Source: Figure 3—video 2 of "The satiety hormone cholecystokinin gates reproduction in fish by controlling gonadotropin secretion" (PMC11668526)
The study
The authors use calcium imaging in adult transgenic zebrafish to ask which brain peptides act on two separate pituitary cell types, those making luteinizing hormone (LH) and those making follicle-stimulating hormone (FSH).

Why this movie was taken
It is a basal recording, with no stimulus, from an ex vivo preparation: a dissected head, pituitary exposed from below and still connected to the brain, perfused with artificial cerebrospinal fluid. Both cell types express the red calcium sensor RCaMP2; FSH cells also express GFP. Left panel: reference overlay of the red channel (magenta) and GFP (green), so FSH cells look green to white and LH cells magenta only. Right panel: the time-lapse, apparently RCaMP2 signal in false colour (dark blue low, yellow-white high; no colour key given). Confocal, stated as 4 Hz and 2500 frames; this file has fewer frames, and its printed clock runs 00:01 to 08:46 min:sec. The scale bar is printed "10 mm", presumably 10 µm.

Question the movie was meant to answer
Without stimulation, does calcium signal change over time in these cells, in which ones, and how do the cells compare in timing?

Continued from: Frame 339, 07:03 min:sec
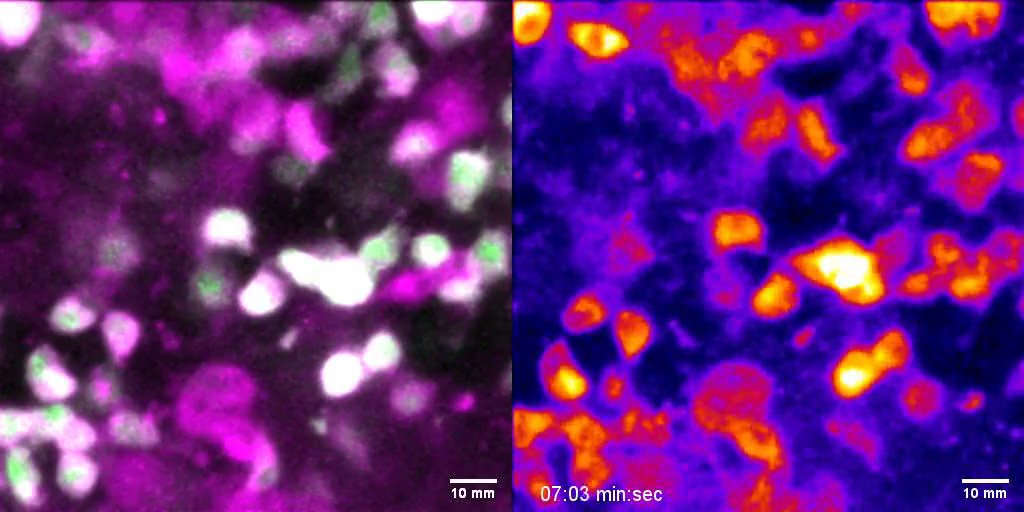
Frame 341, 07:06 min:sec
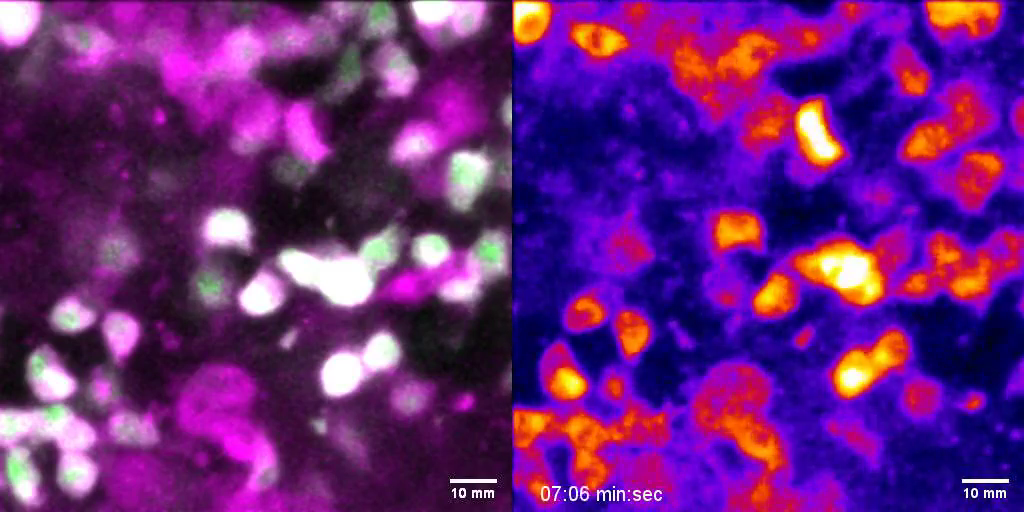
The elongated LH cell fires again, about a minute after its 06:06 peak, so LH cells too can be recurrently active without stimulation. Its RCaMP2 signal is near rest at 07:03, clearly raised by 07:04, most strongly toward its lower half, and saturates the display along most of its length by 07:06. That climb over a few seconds could reflect repeated calcium entry during a burst of firing, or store release building on entry. The adjoining cell and the LH-rich group above stay flat, a second failure to recruit neighbours, which weakens the case for effective calcium coupling at rest. The faint, weakly GFP-positive profile under its lower end brightens with it, as at 06:06, though blur from the bright neighbour may contribute.

The central FSH site clears only slightly, while the probable FSH cell near the upper edge has lost nearly half its rise within about four seconds, a shorter load than at 00:24. Three onsets within about six seconds could share residual input or a local signal, but intervening cells stay quiet and chance overlap remains plausible.

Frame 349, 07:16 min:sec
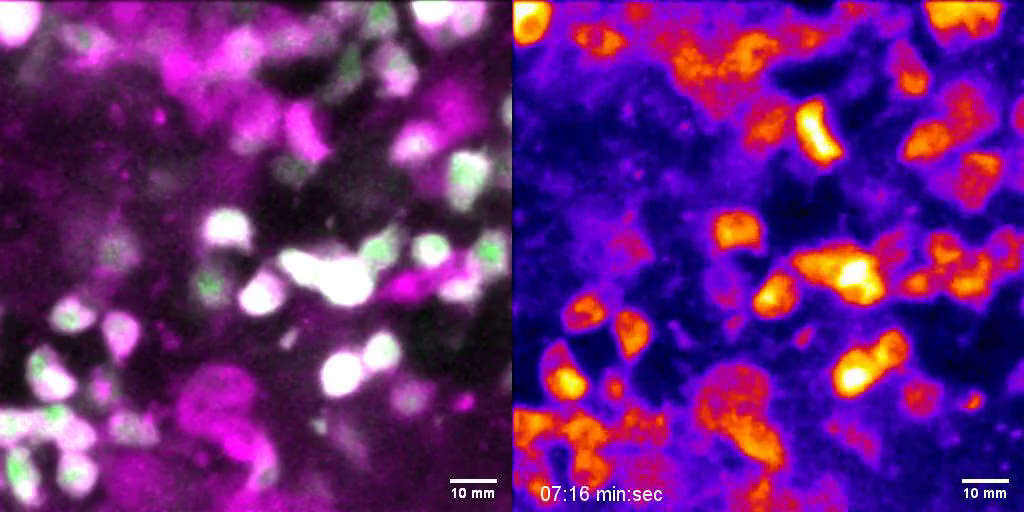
All three recently active cells are now in the clearing phase, and no new large transient starts in these ten seconds. The probable FSH cell near the upper edge loses most of its rise by about 07:11. The elongated LH cell stays near its peak until about 07:11, then declines but is still clearly raised at 07:16. The central FSH site has lost about two thirds of its rise by 07:16. The bright core that remains there is the overlap with its bright partner, which is just as bright when the cluster is at rest.

The central site takes about ten seconds to lose half its rise, similar to 01:16 and much longer than at 02:31. Longer loads probably reflect continued entry or store release opposing the pumps.

The three cells recover separately, so even if a shared input started them, each cell sets its own duration. The cell beside the elongated LH cell and the LH-rich group above remain flat throughout its sustained rise, further evidence against effective calcium spread at rest. The RCaMP2-only middle stretch of the curved group, probably LH, brightens slightly and gradually from about 07:11.

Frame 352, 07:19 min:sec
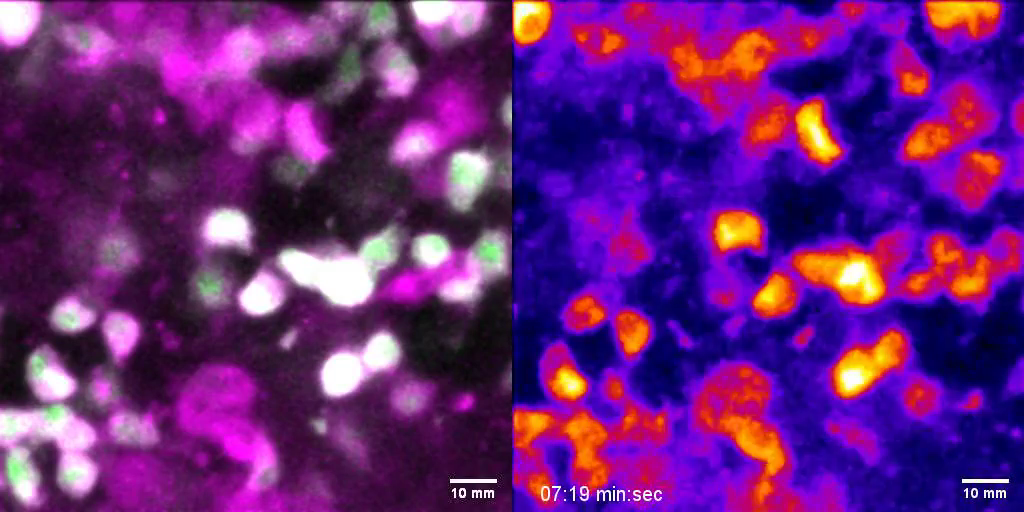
A solitary FSH cell, left of the central cluster, appears to be starting its own calcium rise. Its RCaMP2 signal stays level through 07:18, then brightens across most of the cell body at 07:19. The weakly GFP-positive cell just below it and the FSH cell beyond that do not rise with it, so a general focus shift is unlikely. The step is modest and has only one frame behind it, so it could be the foot of a larger transient or a small, brief calcium entry. In the same frame the lower tip of the curved LH-rich group begins to brighten, far from this cell.

The elongated LH cell remains raised but continues to decline slowly, and the central FSH site is close to its resting level about 20 seconds after onset. The new onsets trail the grouped firing of 06:59 to 07:06 by more than ten seconds. They therefore look more like further independent events than part of that group, although delayed residual input cannot be excluded. The middle stretch of the curved group holds its slight rise.

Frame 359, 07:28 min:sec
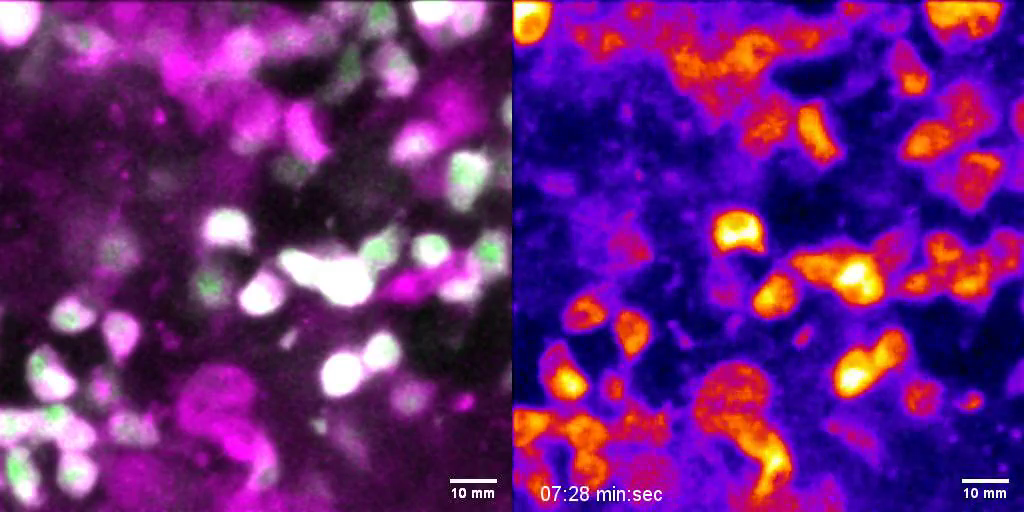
The solitary FSH cell turns its small step at 07:19 into a full calcium transient. Its RCaMP2 signal saturates the display by 07:21 and stays there through about 07:24, then falls by 07:26 and is still raised at 07:28. The 07:19 step was therefore the foot of a larger rise, perhaps initial entry followed by sustained firing or store release. The two cells just below stay flat, so the load remains in one cell.

The lower tip of the curved LH-rich group fires with it and remains bright. This time the RCaMP2-only upper part, probably LH, joins in weakly: it climbs gradually to a peak near 07:26, a few seconds after the tip, while the middle stretch is also slightly raised. The small, late rise could be weak local coupling or paracrine signalling, but the tip has fired before without it. The dim elongated cell and the small cell at the field edge, which rose with the tip at 05:16, do not join, which weakens the case for a fixed co-firing set.

The elongated LH cell nears rest, and the central FSH site has recovered.

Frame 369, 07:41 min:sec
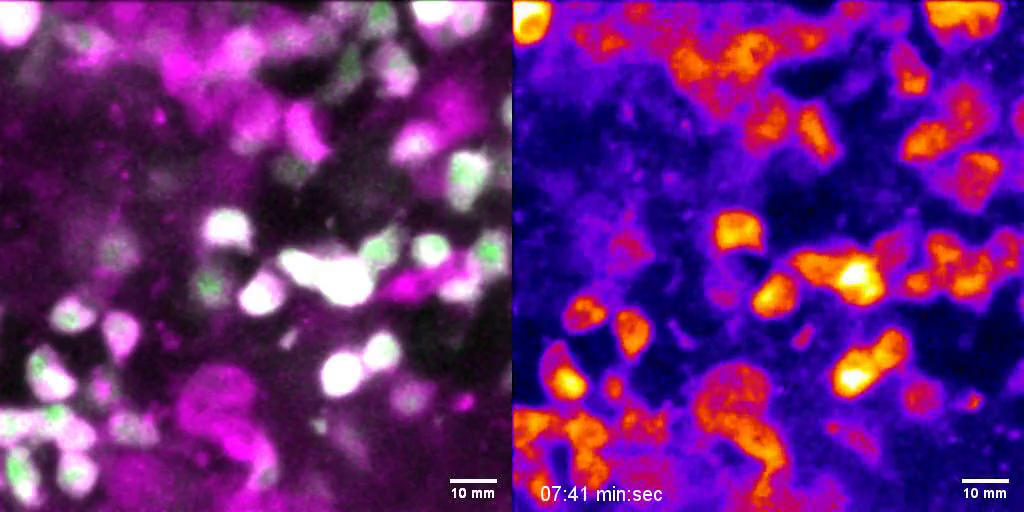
Most gonadotrophs are clearing calcium, and the few new rises are small. The solitary FSH cell falls quickly and then more slowly and is still slightly raised at 07:41, which fits pumping that slows as calcium nears rest. The lower tip of the curved LH-rich group declines over a similar period, and by 07:41 it is close to the middle stretch, which itself remains a little above its earlier level. Their similar start and recovery still do not establish a shared input. The elongated LH cell is back at rest.

The FSH cell in the upper-left corner gives a weak rise near 07:30 and partly recovers, its first since its large 02:37 event, so its earlier minute-long spacing did not continue. The small RCaMP2-only profile, possibly LH, rises and falls again around 07:33. These are separate sites with separate timing.

The central FSH cluster rests. Its bright core is where its members overlap and looks as it did before the 06:59 event, so it reports sensor amount or resting calcium rather than a prolonged load.

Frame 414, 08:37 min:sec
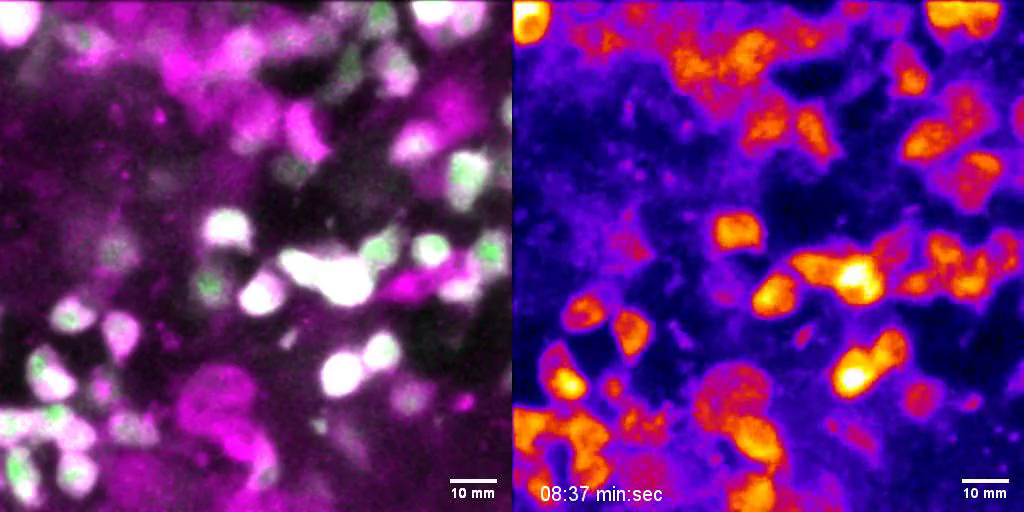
The solitary FSH cell left of the central cluster fires again, about 26 seconds after its last onset. Its RCaMP2 signal saturates the display from 07:46 to about 07:50, is still raised at 07:59 and is near rest by about 08:08. Within the same second or so a lower-left FSH cell brightens. It is not one of the two edge cells that fired in sequence near 01:52; those stay quiet, and this cell, lying just beside them, has not fired before in the movie. So this is not a repeat of that joint event. The two cells firing now are more than 50 µm apart, if the scale bar is in micrometres, and overlap may be chance.

Activity then shifts to the curved LH-rich group. Its lower tip fires briefly at about 08:03. From about 08:21 an RCaMP2-only area below the tip, at the field edge, climbs gradually, and from about 08:28 the RCaMP2-only stretch just above the tip climbs too. Both are probably LH cells, and their slow, staggered rises differ from the abrupt FSH transients. They could reflect local signalling or independent activity; the upper part stays flat. The central FSH cluster remains at rest.

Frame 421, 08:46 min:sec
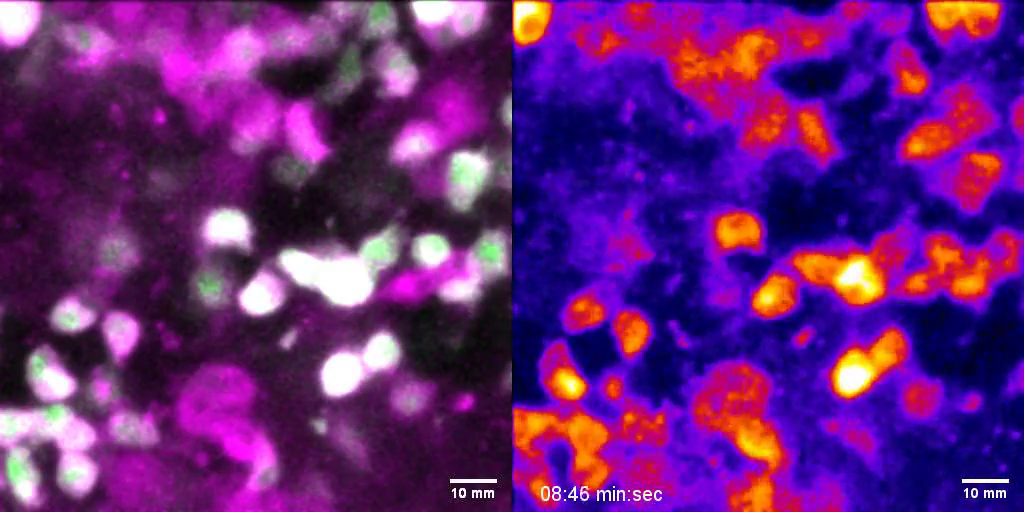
The gonadotrophs end the recording with local calcium loads still in place. The brighter FSH cell of the lower abutting pair fires again from about 08:38 and saturates the display to 08:46, while its touching partner changes little. This is its second transient, more than three and a half minutes after the first. The RCaMP2-only stretch of the curved group, probably LH, stays raised, as does the RCaMP2-only area below the tip, which begins to fall. The upper part of the group is barely above its resting level, so neither rise clearly recruits it. The central FSH cluster stays at rest.

Over the whole movie, unstimulated calcium does change, in both cell types but most often in FSH cells. Firing is mostly irregular and cell by cell, with a few near-coincident local events. FSH transients are mostly abrupt, whereas LH activity includes sharp solitary transients and slow, weak rises in the curved group. No population-wide LH event appears, so any gap-junction coupling was not visibly synchronising LH cells at rest. Hormone release itself was not measured.

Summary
Zebrafish make LH and FSH in separate pituitary cells, in which calcium rises can trigger hormone exocytosis. Here RCaMP2 reports their calcium without added stimulus, with the brain still attached. At the start the elongated LH cell and the tip of the curved LH-rich group clear calcium from earlier events, and the first minute holds only two weak FSH rises. Scattered transients follow, mostly in FSH cells. One site in the central FSH cluster fires at 01:16, 02:31 and 06:59; the corner FSH cell at 00:49, 01:41 and 02:37, then weakly near 07:30. Two neighbouring lower-left FSH cells fire one after the other near 01:52. Three separated cells of uncertain type rise within about a second near 05:16. The elongated LH cell fires near 06:06 and 07:06, without the LH cells beside and above it. RCaMP2-only parts of the curved group, probably LH, rise slowly and weakly near 05:08 and 07:26 and more strongly after 08:21. Most loads clear within seconds to tens of seconds, as pumping would predict.

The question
The movie answers this partly. Calcium clearly changes without stimulation, in both types. Visible events are more frequent in FSH cells. Timing is mostly irregular and cell by cell. Onsets within two to three seconds of each other are only slightly more common than chance would give, so a weak shared influence is possible but not shown. No population-wide LH or FSH event occurs. The companion ex vivo recordings with added GnRH do show LH cells rising together, so such an event would have been visible here. Fine synchrony and true peaks remain unresolved, because frames are about 1.25 seconds apart, the display saturates, focus drifts slowly, some cell types are uncertain, and this is one plane of one preparation. Release was not measured; in mammalian gonadotrophs, calcium entry during spontaneous firing is reported as too small to trigger it (PMC5465261).

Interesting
1. The elongated LH cell fires twice while the LH cells beside and above it stay flat. Zebrafish LH cells pass dye to neighbours (PMC4815020), so coupling may be weak at rest or need stronger drive. I am confident of the solitary firing, but not of the cause. A faint, weakly GFP-positive profile beneath it brightens both times, possibly by blur. Paired recordings, before and after GnRH with a gap-junction blocker, would test coupling.

2. Two lower-left FSH cells fire one to two seconds apart near 01:52, but the first fires alone at 04:12, and a different neighbour fires alone among them at 07:46. Any local link is therefore not obligatory. Confidence that they are linked at all is low. Cross-correlation of full-rate traces against shuffled data, then cutting the stalk or blocking junctions, would test it.

3. Some cells fire repeatedly while equally bright neighbours stay quiet, and one site carries loads of very different length: the central site loses half its rise in about four seconds at 02:31 but in ten or more at 01:16 and 06:59. This suggests a more excitable subset whose entry or release lasts for variable times. Confidence is moderate, because the recording is short and the display saturates. Calcium-channel blockers or store depletion, and a depolarising challenge to quiet cells, would test excitability and calcium source.

